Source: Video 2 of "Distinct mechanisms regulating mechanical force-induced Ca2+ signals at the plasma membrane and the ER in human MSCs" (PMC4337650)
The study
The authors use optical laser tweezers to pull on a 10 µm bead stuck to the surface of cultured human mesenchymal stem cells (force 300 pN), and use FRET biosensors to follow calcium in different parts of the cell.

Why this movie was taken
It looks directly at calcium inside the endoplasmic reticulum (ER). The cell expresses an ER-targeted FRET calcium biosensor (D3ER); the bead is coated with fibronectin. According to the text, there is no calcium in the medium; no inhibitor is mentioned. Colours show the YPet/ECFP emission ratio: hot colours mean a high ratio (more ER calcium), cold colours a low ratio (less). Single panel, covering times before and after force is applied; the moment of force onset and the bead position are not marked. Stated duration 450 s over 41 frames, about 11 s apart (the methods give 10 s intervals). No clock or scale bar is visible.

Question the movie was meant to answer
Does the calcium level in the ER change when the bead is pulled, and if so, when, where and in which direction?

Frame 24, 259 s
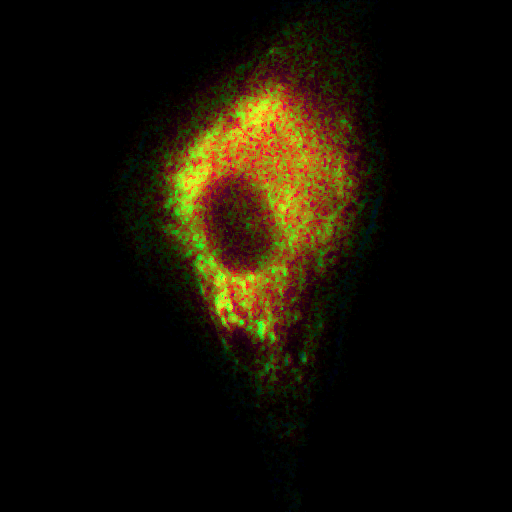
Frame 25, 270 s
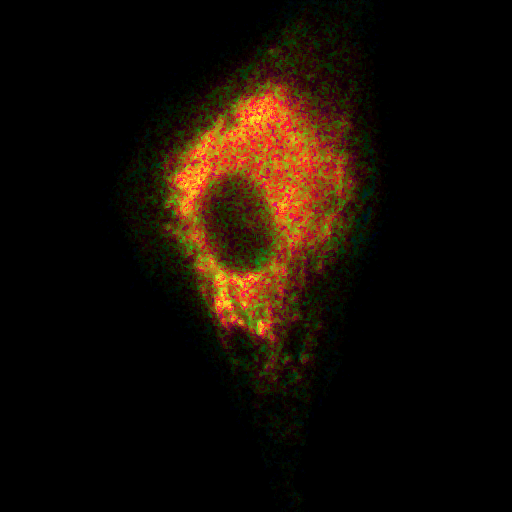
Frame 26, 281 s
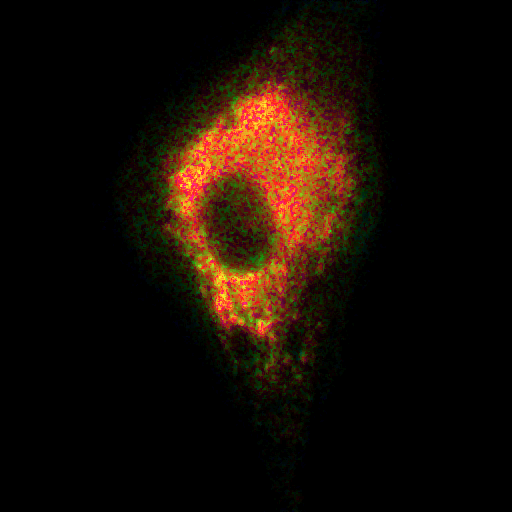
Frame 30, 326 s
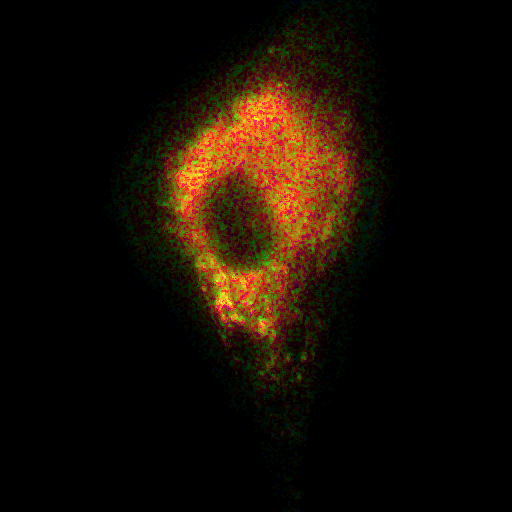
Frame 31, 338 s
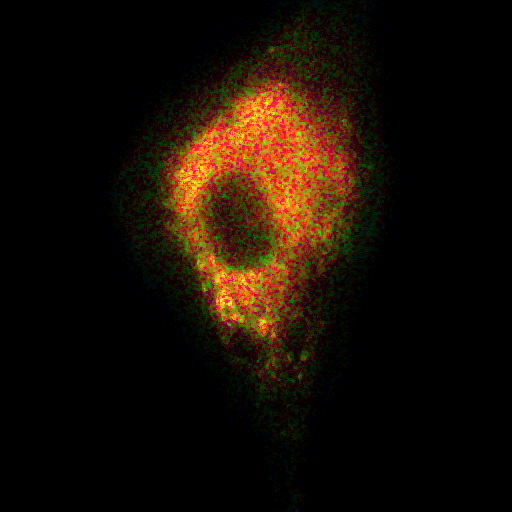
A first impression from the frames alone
The nuclear area moves opposite to the ER, and the largest falls are in the densest ER, as if the two channels differed in sharpness. Frames: in both drops the brightest ER (outer flank, top, lower clumps) reads lowest while the dim nuclear area and sparse margins read higher, and the low spot at the nucleus's lower edge vanishes. Knowledge: signal over the nucleus comes from ER above and below it, so true store loss should lower it too; a uniform lamp or gain change would also push both the same way. Inference: a blurred or displaced YPet image against a sharper ECFP image gives this contrast-dependent pattern. A fast cell twitch between the two exposures could do that, so the drops may report movement faster than the frame interval. The reported fall in the whole-cell average is not readily explained this way.

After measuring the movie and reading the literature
Calcium-store drops partly mimicked by one-colour blur
In both frames where this cell's calcium store seems to empty, the map falls over bright ER but rises over the nucleus, as it would if one of the two colour images were blurred; blur accounts for the pattern and about half of the fall in dense ER, and the rest may or may not be real calcium release.

The paper uses this film as direct evidence that pulling on the cell surface makes the ER lose calcium. Figure 3A marks two falls as release. They are frames 24 and 32, each one frame long.

The decisive test, comparing the raw ECFP and YPet images, could not be run. What follows rests on a clipped colour display of one cell and two events.

The first reader's observation holds in 2 of 2 drop frames and 0 of 39 others. The densest ER falls 27-29 hue degrees while the area over the nucleus rises 20, to a value no other frame approaches. At matched brightness the nucleus rises about 22 degrees and other places 2-3. The rise at sparse margins and the vanishing low spot are weak.

Light over the nucleus comes from ER above and below it and from blur of its bright surround (established knowledge). Store loss should not raise its ratio. A blurred YPet image should, by carrying light from bright ER into dark holes. A blur map made only from the other frames explains R2 0.58 of both event maps and at most 0.10 of any other frame. Fitted outside the nucleus, it predicts most of the nuclear rise; a brightness-only model predicts almost none. The two largest vertical image jumps enter the same two frames, although a third jump, into frame 17, nearly equals the second. Brightness, which seems to follow YPet, is less sharp there; reconstructed ECFP is not. Frames 16-17 are as blurred without the pattern, so blur of both channels does no harm. A mechanical emission-filter changer was used, so one exposure could have been disturbed (inference).

The account does not cover everything. Blur reproduces all of the nuclear rise, about half of the fall in dense ER, and about a quarter of the brightness-weighted mean fall. A uniform fall of about 6 degrees remains, more than in any other frame, though it shrinks with wider blur. Summed reconstructed ECFP rises while summed brightness falls slightly, as true FRET loss would give. I therefore cannot say that the calcium fall is false: a smaller release is at least as likely as none.

What moved is untested. Outer regions shift together, which leans to the instrument, but the field has no fixed landmark. Displacement between channels is not supported as the main cause.

Video 1, with the cytosolic sensor, shows spikes of one sign in nucleus and cytosol; I found no such fault there. Figure 3C's other cells were not available. The paper shows the reversal in Figure 3B without comment. The general risk of sequential exposures is known; no critique of this trace was found.

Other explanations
- Mismatch plus a smaller true release (about 45%). For: residual uniform fall beyond other frames, ECFP sum up and V sum down. Against: residual depends on kernel and an 8-bit clipped display. Cannot be separated from the full mismatch without raw channels.
- Mismatch as the whole drop (about 30%). For: pattern, jumps, single-frame duration. Against: only about half of the dense fall and a quarter of the weighted mean are reproduced.
- True ER release alone (about 10%). For: the mean falls. Against: nucleus rises 20 degrees, 2 of 2 events.
- Displaced YPet as main cause (about 5%). For: jumps. Against: shift-only R2 0.03 and 0.006; reconstructed channel offset no larger than in ordinary frames, up to about 0.8 px.
- Lamp, gain or offset change (under 5%). Against: matched-brightness test; 1/V R2 0.14 and 0.18 against 0.38-0.40 for blur on the same maps.
- Defocus of both channels (under 3%). Against: frames 16-17 are equally blurred without the pattern.
- Compression or splice (under 2%): same map in two separated frames.

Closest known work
- PMC2696040 (opened at passages): nearest. States that sequential exposure with a lag is inadequate in moving cells and that simultaneous dual-emission imaging cancels movement in the ratio. Same principle; it does not treat one-channel blur, an ER sensor or these data.
- PMC4337650 (source, opened): same movie, read as release.
- PMC8418531 (opened at passages): ratio artefacts from background, noise and out-of-focus light; static, mainly at cell edges.
- PMC2603592 (listing only): registration for FRET in moving cells.
- PMC8771564 (listing only): emission ratioing cancels motion in the beating heart.
What is left as new: only that this particular published trace carries such a mismatch. No critique of it was found in the searches run.

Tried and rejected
- Pure displacement, brightness-only, gain/offset and common defocus.
- My first statement that blur leaves only about a third of the dense fall unexplained: a re-test gives about half unexplained, and about three quarters of the weighted mean. Claim narrowed and title changed.
- Sharpness against nucleus-minus-ER contrast in ordinary frames: weak, r = -0.24.
- ln V change against ratio change in event frames: r 0.36 and 0.44; controls -0.21 to -0.31. Moderate only.
- First nuclear mask on Video 1 failed, replaced; a forward simulation returned no output, replaced by a linear fit.
- Video 1 spikes as motion artefacts: not supported; most have ordinary step sizes.

